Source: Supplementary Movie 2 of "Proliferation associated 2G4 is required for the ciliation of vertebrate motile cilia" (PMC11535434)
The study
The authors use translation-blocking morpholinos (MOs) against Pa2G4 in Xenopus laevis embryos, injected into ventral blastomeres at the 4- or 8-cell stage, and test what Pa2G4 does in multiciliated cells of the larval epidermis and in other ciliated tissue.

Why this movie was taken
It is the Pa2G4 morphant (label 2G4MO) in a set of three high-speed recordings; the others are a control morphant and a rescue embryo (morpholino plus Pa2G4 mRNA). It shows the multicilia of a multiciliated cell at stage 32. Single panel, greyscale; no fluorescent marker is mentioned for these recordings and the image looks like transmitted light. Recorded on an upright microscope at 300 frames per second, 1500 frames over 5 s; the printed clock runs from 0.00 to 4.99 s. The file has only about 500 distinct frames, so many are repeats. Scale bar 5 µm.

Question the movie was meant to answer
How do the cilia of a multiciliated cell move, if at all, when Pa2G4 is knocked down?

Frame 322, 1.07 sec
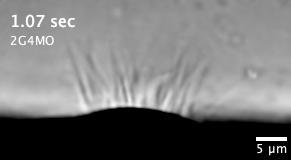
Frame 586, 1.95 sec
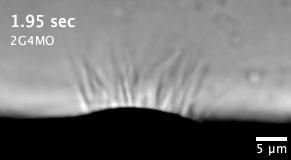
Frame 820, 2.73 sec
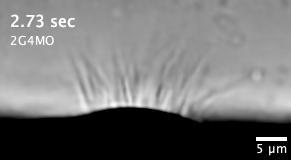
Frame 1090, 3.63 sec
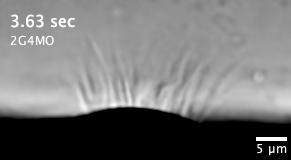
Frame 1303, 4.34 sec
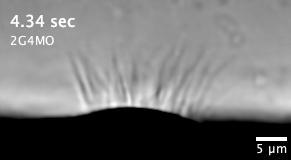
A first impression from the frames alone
Waits between strokes lengthen steadily, then shorten, rather than varying at random. The nine start times in the notes (about 0.22, 0.54, 0.92, 1.32, 1.78, 2.50, 3.53, 4.10, 4.55 s) give waits of about 0.32, 0.38, 0.40, 0.46, 0.72, 1.03, 0.57 and 0.45 s. The first six only rise and the last two fall, while each stroke stays at about 0.2-0.25 s. The notes call this simply 'variable'. An ordered drift would be unusual if dynein fired at random from a fixed, depleted pool. It suggests that a slow variable sets the readiness to fire, for example local calcium, the ATP/ADP balance, cAMP or the mechanical state of the axoneme (inference). With only eight waits and starts timed by eye, chance is possible.

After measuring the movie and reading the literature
One cilium's pauses lengthen, then shorten
In one frog skin cell with Pa2G4 knocked down, one of two cilia tracked waited longer and longer between nine near-identical flicks and then less again, but eight waits from one cilium cannot show that a slow internal process sets the timing.

What could not be tested comes first: the record is five seconds long, one morphant cell was filmed, and no calcium, nucleotide or force was measured. The ordered drift is seen in 1 of 2 tracked cilia.

Most cilia of this Pa2G4 morphant cell stand nearly still, but one shaft between the left crown and the right flank flicks to the right and curls back nine times. The first reader's start times are right to about 10 ms. After removing the bob, tracking gives waits of 0.32, 0.38, 0.40, 0.46, 0.73, 1.02, 0.58 and 0.45 s. No tenth full stroke hides in the gaps: a start detector that finds 91% of half-size synthetic strokes finds none, although it finds only 28% of small starts cut off after two frames. The stroke barely changes, 0.158-0.179 s from start to recovery landmark. What varies is the rest.

Is the order more than chance? Shuffling gives p=0.0033 for a single rise and fall and p=0.008 for neighbouring waits resembling each other, and no single wait carries the correlation. But the pattern was chosen after seeing it, about 16% of random eight-wait series show some striking order, and 20 ms of timing noise breaks the strict sequence in over half of trials. The sequence is real; that it is not random is only suggestive.

At 3.07-3.13 s, inside the longest wait, a line from almost the same base tilts right and stays tilted until about 4.67 s. It resembles a stroke start no better than gap noise, and the next stroke leaves the usual rest position, so I read it as a neighbour. As an aborted stroke it would erase the smooth rise and fall.

The cause is untested. A cell-wide signal should move other cilia too; the right-flank cilium instead shortens its interval as the shaft slows, then holds from 2.74 to 4.71 s while the shaft recovers, weak evidence against one. Neighbours shift near shaft recoveries in 2 of 3 cases, no more than chance allows (p=0.13).

Control and rescue cells beat continuously and offer no waits. The paper reports 'slow and irregular beating' and plots separate events in Fig. 2d; no interval analysis was found. Beat intervals correlated over seconds are known in Chlamydomonas, so even a true drift would be a new setting for a known behaviour. Long recordings of many morphant cilia would settle it.

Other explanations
1) Slow internal variable private to this cilium (calcium, nucleotide, dynein readiness): 17%. For: serial correlation p=0.008; seconds-long correlated beat intervals are known in Chlamydomonas. Against: 1 cilium of 2; nothing chemical measured.
2) Slow variable shared by the cell: 5%. Against: the right-flank cilium departs at 0.79, 1.25, 1.83, 2.31, 2.59 and 4.71 s, shortening its interval to 0.28 s just as the shaft's waits lengthen, and is held from 2.74 to 4.71 s while the shaft speeds up again. One cilium, so a weak test.
3) Contact or flow from neighbours: 16%. For: neighbouring lines shift at about 2.00, 3.09 and 4.67 s. Against: only 2 of 3 fall within 60 ms of a shaft recovery, chance 0.13; flank state is not enriched at shaft starts (6 of 9 up versus 63% of the time); the 3.07 s tilt comes after the long wait has begun.
4) Aborted shaft stroke at 3.07 s splitting the longest wait, which would refute the smooth drift: 4%. For: a weak likeness (0.27, amplitude 0.29 at 3.08 s), and a two-frame start of that size is caught only 28% of the time. Against: it is no better than gap noise, and the next stroke starts from an unchanged rest position.
5) Frame timing, splice or drift artefact: under 1%.

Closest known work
Nearest: PMC7616081 (opened). Chlamydomonas interbeat intervals are correlated over hundreds of beats, with a slow oscillation of about 6 s in one example cell; shuffling removes the correlation, and the authors suggest calcium. Same: slowly varying beat timing. Differs: continuous fast beating in an alga, about a thousand successive beats per cell, 67 cells. Left as new, if real: the drift sits in the rests of an intermittently firing cilium in a vertebrate morphant, seen in 1 cilium.
PMC7005269 (opened): mutants lacking central pair or spokes sit in an equilibrium of beating and non-beating states shifted by pressure; no wait order in the passages read. PMC12979858 (opened): mouse cilia with central-pair loss rotate at lower frequency; no pause timing in the passages read. PMC4204823 (abstract only): Spag6-null tracheal cilia are slow and unsynchronised. PMC11942550 (abstract only): random calcium bursts in developing Xenopus multiciliated cells; about actin, not beat timing.

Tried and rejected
Missed full strokes (none; brief small starts not excluded); duplicate or spliced frames and stage drift; a simple rest-position threshold, which missed strokes after 3.1 s because the neighbour's tilt raised the baseline, so the motion template was used instead; single-frame start matching, which gave a false hit at 3.05 s from frame jitter; stroke size from the furthest moving pixel, too noisy to relate to waits; beat rates of control and rescue, where crowded cilia and whole-image vibration prevent a trustworthy single-cilium value; coupling of shaft starts to flank state (none); neighbour shifts against shaft recoveries (2 of 3, chance 0.13).

